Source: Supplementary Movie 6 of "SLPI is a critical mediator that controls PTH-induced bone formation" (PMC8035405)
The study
The authors ask how parathyroid hormone, used to treat osteoporosis, coordinates bone-forming osteoblasts and bone-resorbing osteoclasts, and test the role of the serine protease inhibitor SLPI in knockout mice and in cultured cells.

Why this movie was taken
It is the Slpi-overexpressing condition of an in vitro coculture experiment; a companion movie shows mock-transduced control cells. Mouse MC3T3-E1 osteoblastic cells carrying EGFP (green) and a retroviral Slpi vector were cultured with primary mouse osteoclasts expressing TRAP-tdTomato (red) on a collagen gel-coated glass-bottom dish. The red channel can also include tdTomato+ mononuclear cells. Time-lapse confocal imaging followed 3 days of coculture. White arrowheads, added by the authors, mark what they judged direct osteoblast-osteoclast contact. Scale bar 50 µm. Playback 1,440×; a clock in minutes is printed, reading 0 in the first usable frame and 240 in the last. The fields in these two frames look different, so the file may join more than one field; this is not stated.

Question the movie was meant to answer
How do Slpi-overexpressing osteoblastic cells and osteoclasts behave when they meet, and how long does each contact last?

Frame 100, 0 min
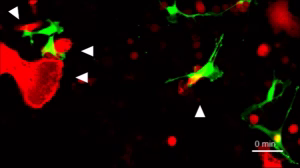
This coculture isolates the meeting between bone-forming and bone-resorbing cells. In bone, osteoblast-lineage cells supply RANKL and M-CSF, which drive myeloid precursors to fuse into multinucleated osteoclasts; osteoclasts dissolve mineral and matrix, and return signals that influence osteoblasts. Some of this exchange is secreted and some needs membrane contact. SLPI is a secreted serine protease inhibitor, so osteoblasts overexpressing it could change protease activity at the cell surface or in the matrix, and with it adhesion, as well as their own differentiation. The movie asks whether such contacts persist.

After three days together, the two populations already touch at several sites. A TRAP-expressing giant cell, about 100 µm across even though cut off by the field edge, is probably a mature, fused osteoclast; its dim lobe with a bright rim suggests a thinly spread region bordered by thicker cytoplasm. An EGFP osteoblastic cell sits wedged between its margin and a compact TRAP-positive cell, while another abuts an elongated one. Elsewhere, an osteoblastic cell with long processes overlaps a small TRAP-positive cell, though signal overlap alone cannot exclude stacking in depth. The scattered round cells, roughly 15 µm wide, are probably mononuclear. One frame shows contact, not its duration.

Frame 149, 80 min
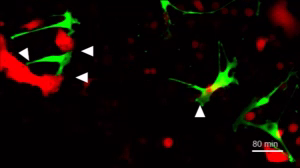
The giant osteoclast retracts, yet the osteoblastic cell beside it holds on. The osteoclast's dim lobe fills in mostly between 20 and 40 min, but the cell goes on shrinking at a steady pace, losing nearly half its visible area between 20 and 80 min and ending as a thick band, which supports the earlier reading of a thinly spread lobe. On flat substrates, osteoclasts spread on a peripheral belt of podosomes; losing that adhesion while actomyosin contracts would probably produce this collapse.

As the margin withdraws, the broad contact becomes two points: the osteoblastic cell keeps one process on the osteoclast's neck and another near its tip, with a gap opening between. Adhesion at those tips probably resists separation, although active process extension could also maintain contact.

Not every meeting lasts. The elongated TRAP-positive cell separates from its neighbour, losing its arrowhead by 50 min, while the compact cell remains close to both osteoblastic cells. In mid-field, the small TRAP-positive cell slips largely out of overlap at 20-30 min, staying at its partner's edge, then shortens and overlaps it again from 40 min. Attributing this persistence to SLPI requires the control movie.

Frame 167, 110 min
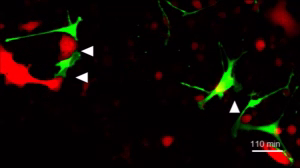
The osteoblastic cell loses one of its two holds on the giant osteoclast and keeps the other. Through 100 min its long process thins but still reaches the osteoclast's neck; by 110 min it has let go and pulled back nearly 50 µm into a shortened cell body. Such fast withdrawal suggests the process was under tension and recoiled, probably with actomyosin contraction, once adhesion failed. A small spike left on the osteoclast near the lost contact fits a margin that was being tugged, supporting adhesion that resisted separation.

The osteoclast meanwhile draws its bulk away, thinning the bridge to its tip, where the second contact persists. The osteoblastic cell also spreads a thin lobe beside the compact TRAP-positive cell, so that contact appears actively renewed.

In mid-field, TRAP signal now lies both over the osteoblastic body and beside its lower process. The cells are rearranging, but overlap cannot show whether one contact continued or another formed.

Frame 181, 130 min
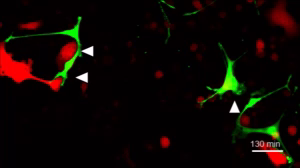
The osteoblastic cell tightens its remaining hold on the giant osteoclast and gains an osteoblast neighbour. By 120 min the thin lobe it spread beside the compact TRAP-positive cell meets a descending process from the osteoblastic cell above. By 130 min the two form a nearly continuous, straighter strand, suggesting tension along it. Osteoblasts elsewhere join through cadherins and connexin 43, but no junction is resolved here. The compact cell elongates along the strand's inner side, so its contact persists while its shape adapts.

At the osteoclast tip, the osteoblastic process forks into two prongs that straddle it, while the bridge to the osteoclast's bulk thins further. Active protrusion is therefore probably helping to maintain this contact, alongside passive adhesion.

In mid-field, the osteoblastic cell shortens its side process and ruffles at the opposite edge. TRAP signal still lies over its body, only slightly weaker, while a thinned lower process also reaches a small TRAP-positive cell, so the osteoblast is probably engaged with two partners at once.

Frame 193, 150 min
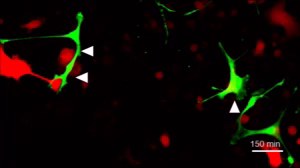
The osteoblastic cell turns its hold on the giant osteoclast's tip into a cup. Its two prongs lengthen from 130 to 140 min, and by 150 min they flank the tip on both sides with small spikes at the rim. This growth strengthens the case for active, probably actin-driven protrusion over passive adhesion alone. The osteoclast's bridge stays thin but intact, and the spike on its main body is gone by 150 min as that margin rounds off, consistent with relaxation of a formerly tugged edge.

The compact TRAP-positive cell rounds up yet stays against the osteoblast strand, while a dimmer TRAP-positive body emerges on the strand's other side. It may be a lobe passing over or under the strand, or a second mononuclear cell previously hidden behind it.

In mid-field, the osteoblastic cell broadens its ruffling edge away from the small TRAP-positive cell, which its thin process still reaches. Near the scale bar, another TRAP-positive cell parts from an overlapping osteoblastic process, so contact is not uniformly stable.

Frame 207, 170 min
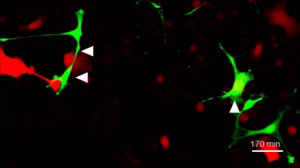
The osteoblast strand keeps its grip on both TRAP-positive partners, but a TRAP-positive cell now squeezes across it. The strand thins sharply between 160 and 170 min as the compact rounded part shrinks on its inner side and the dim body broadens on the other. This reciprocal change favours one cell passing a thin lobe over or under the strand, rather than a second cell emerging, though no continuity is resolved. The strand's narrowing suggests stretching or displacement without breakage. Its cup still holds the giant osteoclast's tip, and the osteoclast raises a small bump at the base of its intact bridge, probably renewed local pulling or protrusion.

In mid-field, the TRAP-positive partner stays overlapped with the osteoblastic body, slightly more so by 170 min, which supports a lasting contact. That cell withdraws its side process and spreads a thin lamella below, while its process toward the small TRAP-positive cell becomes beaded and tenuous. A neighbouring osteoblastic cell retracts its far process by roughly 40 µm yet remains beside a TRAP-positive cell, showing selective remodelling.

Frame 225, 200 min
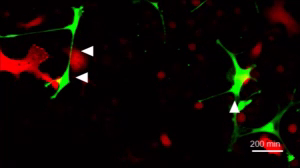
The giant osteoclast switches from retracting to spreading again without releasing the osteoblast. The bump at its bridge base grows into a rimmed loop by 180 min, then a thin fan about 35 µm wide by 190 min, so protrusion now explains that bump better than pulling. Bright dots along the fan's edge could be small ruffles or adhesion-rich thickenings, but the reporter does not mark actin, so podosomes are only a guess. Between 190 and 200 min the bridge thickens while the rounded tip shrinks, suggesting cytoplasm moves into the bridge. The osteoblastic prongs splay but keep contact.

The TRAP-positive body leaves the strand's inner side, all but a sliver, between 170 and 190 min and consolidates outside, supporting one cell crossing over or under. The strand thins further to a taut thread, unbroken.

In mid-field, the TRAP signal shifts from over the osteoblastic body to its edge, suggesting a partner sliding past while staying close, and the thin process still reaches the small TRAP-positive cell.

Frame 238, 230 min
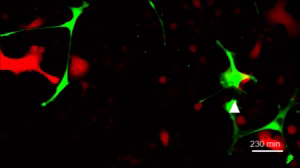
The osteoblastic cell is letting go of the giant osteoclast after more than three hours of contact. It still overlaps the osteoclast's tip at 210 min, but by 220 min it has withdrawn the prong on the osteoclast's far side and the authors' lower arrowhead is gone. By 230 min the tapered tip lies beside a smooth, spindle-shaped osteoblast with little or no overlap. The other prong has lengthened away, so this looks like loss of the cup and redirected protrusion rather than tearing. The osteoclast's fan collapses into a fingered lobe by 210 min, then a blunt stub, so its renewed spreading was brief.

The compact TRAP-positive cell rounds up beside the unbroken strand; its arrowhead disappears by 210 min, though the gap is barely resolved.

In mid-field, the osteoblastic cell thins its lower link to a thread and ruffles on the opposite side, while its TRAP-positive partner curves along its edge. That contact and the fine process persist, so release is selective.

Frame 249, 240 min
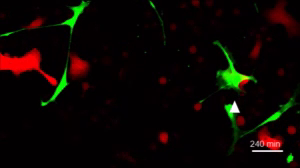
The system ends with one osteoblast-osteoclast partnership surviving while others come apart. In mid-field, the osteoblastic cell loses the last threads of its lower link, and the osteoblastic part below pulls back with a smoother edge. The cell still grips its TRAP-positive partner, which shortens from a curved strip into a compact crescent against it, and its fine process still reaches the small TRAP-positive cell. Adhesion is therefore probably regulated site by site.

The giant osteoclast's tip rounds and now sits a few micrometres from the osteoblast, confirming release. Near the scale bar, a branched osteoblastic cell closes its window-like gap, drops its descending process and tightens into a spindle, lifting clear of the TRAP-positive cell below, probably by contraction after local adhesion loss.

The authors' last arrowhead remains in mid-field, so that contact's full duration is unknown, and its continuity is uncertain given the earlier sliding. Whether SLPI prolonged these contacts needs the control.

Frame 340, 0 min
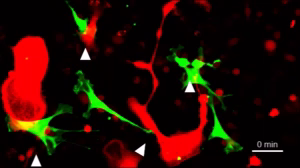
The movie restarts with a second field, so these are different cells and the contacts followed so far have not re-formed; the earlier "system ends" applied only to the first field. Here the two populations again already touch, at four marked sites, but through different kinds of contact.

A giant osteoclast, roughly 130 µm long, rests a dim, bright-rimmed lobe against an osteoblastic cell, with strong signal overlap along its edge. The lobe is probably thinly spread, as in the first field, and the osteoblastic cell also extends a broad lamella and thin processes elsewhere. Another osteoblastic cell reaches a U-shaped osteoclast's arm with only a long, tapered tip. That osteoclast's other arm sends a fine thread to a branched osteoblastic cell.

A beaded TRAP-positive strand, over 150 µm long, also runs from the U-shaped osteoclast toward another TRAP-positive body, possibly a retraction remnant or intercellular bridge. Whether the broad contact outlasts the tip contacts remains to be seen.

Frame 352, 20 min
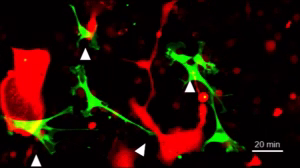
The giant osteoclast shifts its mass toward the osteoblastic cell, so the broad contact grows. Its far edge retracts about 20 µm at an even pace over the 20 min and becomes a shallow concave arc between sharp corners, suggesting actomyosin tension between remaining adhesions. Meanwhile TRAP signal extends farther across the EGFP body, as if one cell slides over or under the other. The osteoblastic cell narrows its side lamella to a thin process, perhaps stretched or partly retracted.

At the uppermost site, the TRAP-positive cell narrows while the osteoblastic cell extends a lamella beneath and beyond it, so active protrusion probably helps maintain this contact, as in the first field.

The tip contact on the U-shaped osteoclast holds. On its other arm, the rounded end pinches to a narrow neck but keeps its thread to the branched osteoblastic cell; it may be a separate mononuclear cell, so my earlier assignment of that thread to the osteoclast is uncertain. The beaded strand thins without breaking.

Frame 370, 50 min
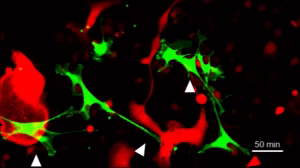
The giant osteoclast spreads past its osteoblastic partner instead of retreating. Between 20 and 40 min its thin, bright-rimmed lobe widens, and a second thin, rimmed area opens on the osteoblast's far side; meanwhile its opposite end narrows, tapering to a point by 50 min. Protrusion at one end with retraction at the other suggests the osteoclast is moving over or under the osteoblast. Their overlap looks less intense, probably because the osteoclast thins there, since the cells remain superimposed.

The uppermost contact fails. The osteoblastic cell drops its long process by 30 min, clings by a narrow tip at 40 min, then rounds up clear of its partner by 50 min, when the authors' arrowhead is gone. Small EGFP spots left at the TRAP-positive cell are probably torn adhesive remnants, so the lamella did not secure this contact.

The U-shaped osteoclast keeps its tip contact. The round body now parts from its other arm while keeping its thread to the osteoblast, supporting a separate mononuclear cell.

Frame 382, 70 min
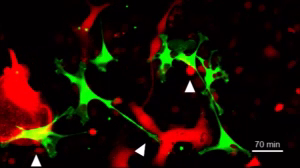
The round TRAP-positive cell reels itself in to the branched osteoblastic cell, turning a thread contact into a body contact. It travels about 50 µm, most of it by 60 min, as the thread shortens; by 70 min it sits against the osteoblast with signal overlapping at the join. This strengthens the case for a separate mononuclear cell, and suggests the thread was an anchored tether or retraction fibre along which it contracted.

The giant osteoclast keeps moving toward its osteoblastic partner: its rear thins into a tail while its opposite margin advances several micrometres. The thin area on the osteoblast's far side shrinks as the osteoblast lies more along the osteoclast's edge and overlaps it more strongly, so the earlier spreading past it was only partial.

The U-shaped osteoclast shortens its freed arm but keeps the tip contact. The osteoblast that lost its partner respreads into a triangle without rejoining, so it had detached rather than died.

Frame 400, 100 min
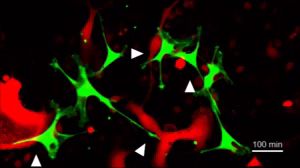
The giant osteoclast pulls in its rear and shifts sideways off the osteoblastic cell, so a broad overlap becomes an edge contact. Its tail is gone by 80 min, leaving a rounded lobe, and a concave margin deepens as the rim-bounded thin region fills in by 100 min. The osteoblastic body loses most of its TRAP overlap, lying just outside the osteoclast but keeping a long process along its rim and raising an arm beside its margin. The contact is therefore probably being remodelled by both cells, and the earlier advance toward the osteoblast did not last.

A new contact forms with a TRAP-positive swelling on the beaded strand, marked from late in the 70 min frame. The branched osteoblastic cell broadens against it by 90 min. The round mononuclear cell slides about 20 µm along its osteoblast, so adhesion there permits movement.

The U-shaped osteoclast keeps its tip contact. The detached osteoblast lengthens processes toward TRAP-positive cells, including its former partner, but renewed contact is unconfirmed.

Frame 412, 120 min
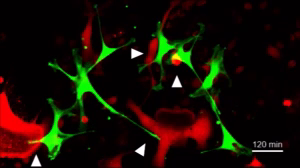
The giant osteoclast pulls away from its osteoblastic partner, which keeps hold by a single process. The osteoclast's upper lobe withdraws steadily, about half by 110 min and most by 120 min, leaving fine spikes and TRAP-positive specks along the vacated margin, probably retraction fibres and membrane remnants from adhesions that released late. The osteoblastic process shortens from roughly 40 to 25 µm but still overlaps the osteoclast's thin region, so the contact shrinks without breaking.

The U-shaped osteoclast does the opposite: a small bump between its arms grows into a thin, bright-rimmed lobe about 60 µm wide by 120 min. The osteoblast's tip contact holds throughout, so that spreading does not dislodge it.

The round mononuclear cell slides farther along its osteoblast and overlaps it more strongly, probably moving partly over or under it. The once-detached osteoblast now reaches another osteoblast, and the giant osteoclast's partner links to that same neighbour by a thin process, although junctions are not resolved.

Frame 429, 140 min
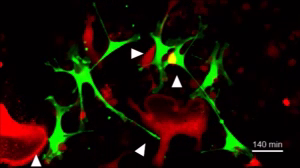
The osteoblastic cell gives up its process over the giant osteoclast but keeps touching the rim. The process shortens to about 10 µm by 130 min and is gone by 140 min, leaving the cell body tapered to a small point against the osteoclast. Meanwhile, the osteoclast loses its spikes and bulges a few micrometres toward its partner as a smooth, convex edge, so residual retraction has given way to slight spreading.

The U-shaped osteoclast pushes its thin lobe out another 20 µm and opens a second beside it. One thick arm dims as this happens, suggesting that cytoplasm redistributes into the spreading area. The osteoblast's tip contact still holds.

The round mononuclear cell now overlaps its osteoblast almost completely, probably lying above or below it; engulfment cannot be excluded. The swelling on the beaded strand compacts against its osteoblast while its thread to the U-shaped osteoclast is no longer resolved, suggesting it may be a separate cell body rather than part of a bridge.

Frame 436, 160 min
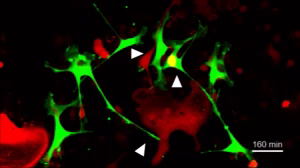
The osteoblastic cell and the giant osteoclast part, ending a contact that began before this recording. By 150 min the osteoblast narrows and draws its body back from the rim, and the authors' arrowhead is gone. The osteoclast's edge stays smooth, so this looks like quiet release, probably of an adhesion already reduced to a point. The osteoblast's lower fringe still lies within a few micrometres of the rim, so a fine residual contact cannot be excluded.

The U-shaped osteoclast merges its thin lobes and absorbs its side spike into one dim sheet over 100 µm wide, as one arm thins, further supporting cytoplasm flowing into a flattening cell. The osteoblast's tip contact holds.

The swelling tapers but still touches its osteoblast. A fine thread now visibly joins it to the spreading sheet, weakening my suggestion that it is a separate cell.

The elongated TRAP-positive cell contracts from about 85 to 30 µm, mostly by 150 min, and rests on the process of the once-detached osteoblast, possibly a renewed contact, though unmarked. The round mononuclear cell remains overlapped by its osteoblast.

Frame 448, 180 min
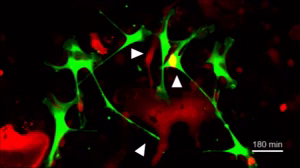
The U-shaped osteoclast keeps flattening while its osteoblast partner holds the same tip contact. By 180 min its sheet spans roughly 150 µm and its outer zones grow dim as signal concentrates in a central band, consistent with further thinning at the edges. A pointed protrusion on its upper side breaks into specks at 170 min and then fades. The branched osteoblast's foot now overlaps the sheet's edge, a possible new, unmarked contact.

That osteoblast meanwhile loosens its hold on the TRAP-positive swelling. Its lower body thins to a thread by 170 min, leaving an isolated EGFP fragment near the swelling, probably a torn process. The swelling stretches into a slim spindle by 180 min, and a gap opens along most of the interface, although the arrowhead remains. The neighbouring mononuclear cell stays overlapped by its osteoblast.

The giant osteoclast lowers its upper margin by only 7-10 µm, mostly after 170 min, and stays a few micrometres from its former partner without a marked contact returning.

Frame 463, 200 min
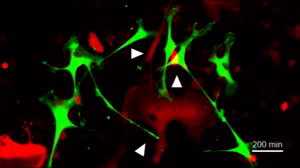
The overlapped mononuclear cell partly emerges from its osteoblast while keeping contact. From 190 min its upper end reappears in the gap between two osteoblast arms, and by 200 min it is a slanted body with only its base overlapped. This weakens engulfment and favours sliding over or under.

The TRAP-positive swelling contracts upward into a straight band, leaving a fine thread to the U-shaped osteoclast. A gap separates its lower part from the osteoblast, so any surviving contact is near its top. The once-detached osteoblast drops its long outer process by 190 min and now points toward this band, though contact is unconfirmed.

The U-shaped osteoclast withdraws its thin arm and pushes out a rounded, bright-rimmed lobe; the tip contact still holds.

The giant osteoclast collapses its thin region and lowers its margin almost another 20 µm. A strand about 25 µm long still reaches the TRAP-positive specks, probably a retraction fibre, supporting the idea that they mark late-releasing adhesions.

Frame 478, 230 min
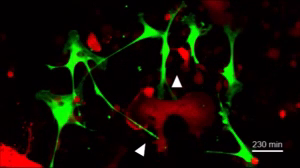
The osteoblastic sheet over the mononuclear cell comes apart and releases it. Through 210 min two EGFP arms still bridge it; by 220 min they have separated and the TRAP-positive cell lies almost fully exposed in the gap. That rules against engulfment, and the "branched osteoblast" was probably two joined cells, though division cannot be excluded. By 230 min the mononuclear cell keeps a thin thread to one arm and lies close to the other, so contact persists only marginally. The second arm's long process to a distant osteoblast snaps between 220 and 230 min, its ends recoiling apart, which indicates tension.

The straight TRAP-positive band loses its arrowhead by 210 min. By 220 min it is gone, with one rounded body near the U-shaped osteoclast and a smaller one above, probably after rupture and recoil. The lower body reaches the osteoclast by 230 min.

At the same time that osteoclast stops spreading: one side of its sheet empties to a bright-rimmed remnant, its area falls by about 15% and its remaining signal brightens, so collapse has begun there. The tip contact still holds. The once-detached osteoblast now touches the first arm.

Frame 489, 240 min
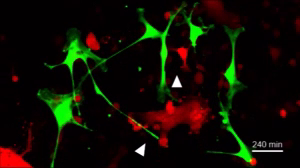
The U-shaped osteoclast completes its collapse, yet the osteoblast keeps its tip contact. The failure that began on one side now takes the whole sheet: in this 10 min step the cell loses another third of its area and becomes a shrunken, brighter, ragged mass, losing its rounded lobe and shedding TRAP-positive clumps and specks along the edge. This is faster and rougher than its earlier reshaping, so it probably reflects adhesion loss with contraction, or blebbing and fragmentation of a dying cell. In living bone, osteoclasts can also split into smaller daughter cells (PMC7938889). Without a death or nuclear marker these cannot be separated.

The osteoblast tip now meets a round knob barely joined, if at all, to the main mass, so what it holds may be a fragment. The branched osteoblast's foot is left short of the withdrawn margin, with a fine process reaching the specks.

The mononuclear cell draws into a triangle on its thread to the first arm, while the second arm's process retracts about 20 µm away. Both arrowheads remain: one contact spans all 240 min, the other survives only tenuously. Attributing this durability to SLPI still requires the control.

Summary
Osteoblasts and osteoclasts repeatedly touch, remodel and separate, each changing shape on its own schedule. In the first field, the giant osteoclast retracted by 80 min. Its osteoblast partner lost one hold by 110 min, cupped the osteoclast's tip by 150 min, and let go by 220-230 min. A brief osteoclast fan at 190 min did not save the contact. A mononuclear-sized TRAP-positive cell apparently slid across the osteoblast strand, and a mid-field pair stayed together to 240 min.

In the second field, another giant osteoclast first increased its overlap with an osteoblast, then shifted off, and they parted at about 150 min. A round TRAP-positive cell drew in along a thread by 70 min, became overlapped by its osteoblast, then re-emerged from 190 min. A U-shaped osteoclast spread into a sheet of about 150 µm by 180 min, kept spreading to 220 min and collapsed by 240 min, while one osteoblast tip stayed on it or its fragment. Contact therefore probably reflects a local balance of adhesion, protrusion and contraction.

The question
Osteoblasts hold osteoclasts through broad overlaps, cups, threads or tips, and both partners remodel the contact. Of ten marked sites, two ended by 50 min, one (a second hold on the first giant osteoclast) by 110 min, one by 150 min and three at about 210-220 min; three were still marked at 240 min, one of them tenuous. Eight were present at 0 min, so their durations are minimums. Only the contact with the TRAP-positive swelling formed and ended in view, lasting about 140 min by the arrowheads. The 0 and 170 min frames (first field) and 20, 140 and 240 min frames (second field) show this best.

In the mock control, also two fields of 240 min, seven sites were marked. They lasted from under 10 to about 170 min, with a median near 50 min against about 170 min here, and none was still marked at 240 min. This suggests that osteoblasts overexpressing Slpi keep contact longer. It is not proof: the fields are few and differ in osteoclast size, many contacts are cut off by the start or end, and the arrowheads are the authors' choice. Overlap cannot prove membrane contact. In living bone, osteoclasts touching osteoblasts do not resorb, and parathyroid hormone raised the number of contacts but not their duration (PMC5775424).

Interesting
First, one osteoblast tip kept its contact while the osteoclast spread, thinned and collapsed. A small, specialised adhesion could resist large shape changes; I am fairly sure of the persistence, not the mechanism. Live cadherin or integrin reporters and blocking antibodies could test it.

Second, small TRAP-positive cells slid across osteoblasts, and one emerged after almost complete overlap. Osteoblasts may serve as a migration surface for osteoclast precursors. I am moderately sure of the sliding, but not of the cells' identity. Fast z-stacks with nuclear and precursor markers, followed through to fusion, would test this.

Third, the U-shaped osteoclast lost nearly half its area within 20 min, one side first, and shed TRAP-positive clumps. This could be death, contraction or fission into daughter cells, which happens in living bone (PMC7938889); the collapse is clear, its cause unknown. Annexin V, caspase, nuclear and actin reporters could separate these, and tracking the clumps would show whether osteoblasts take them up.

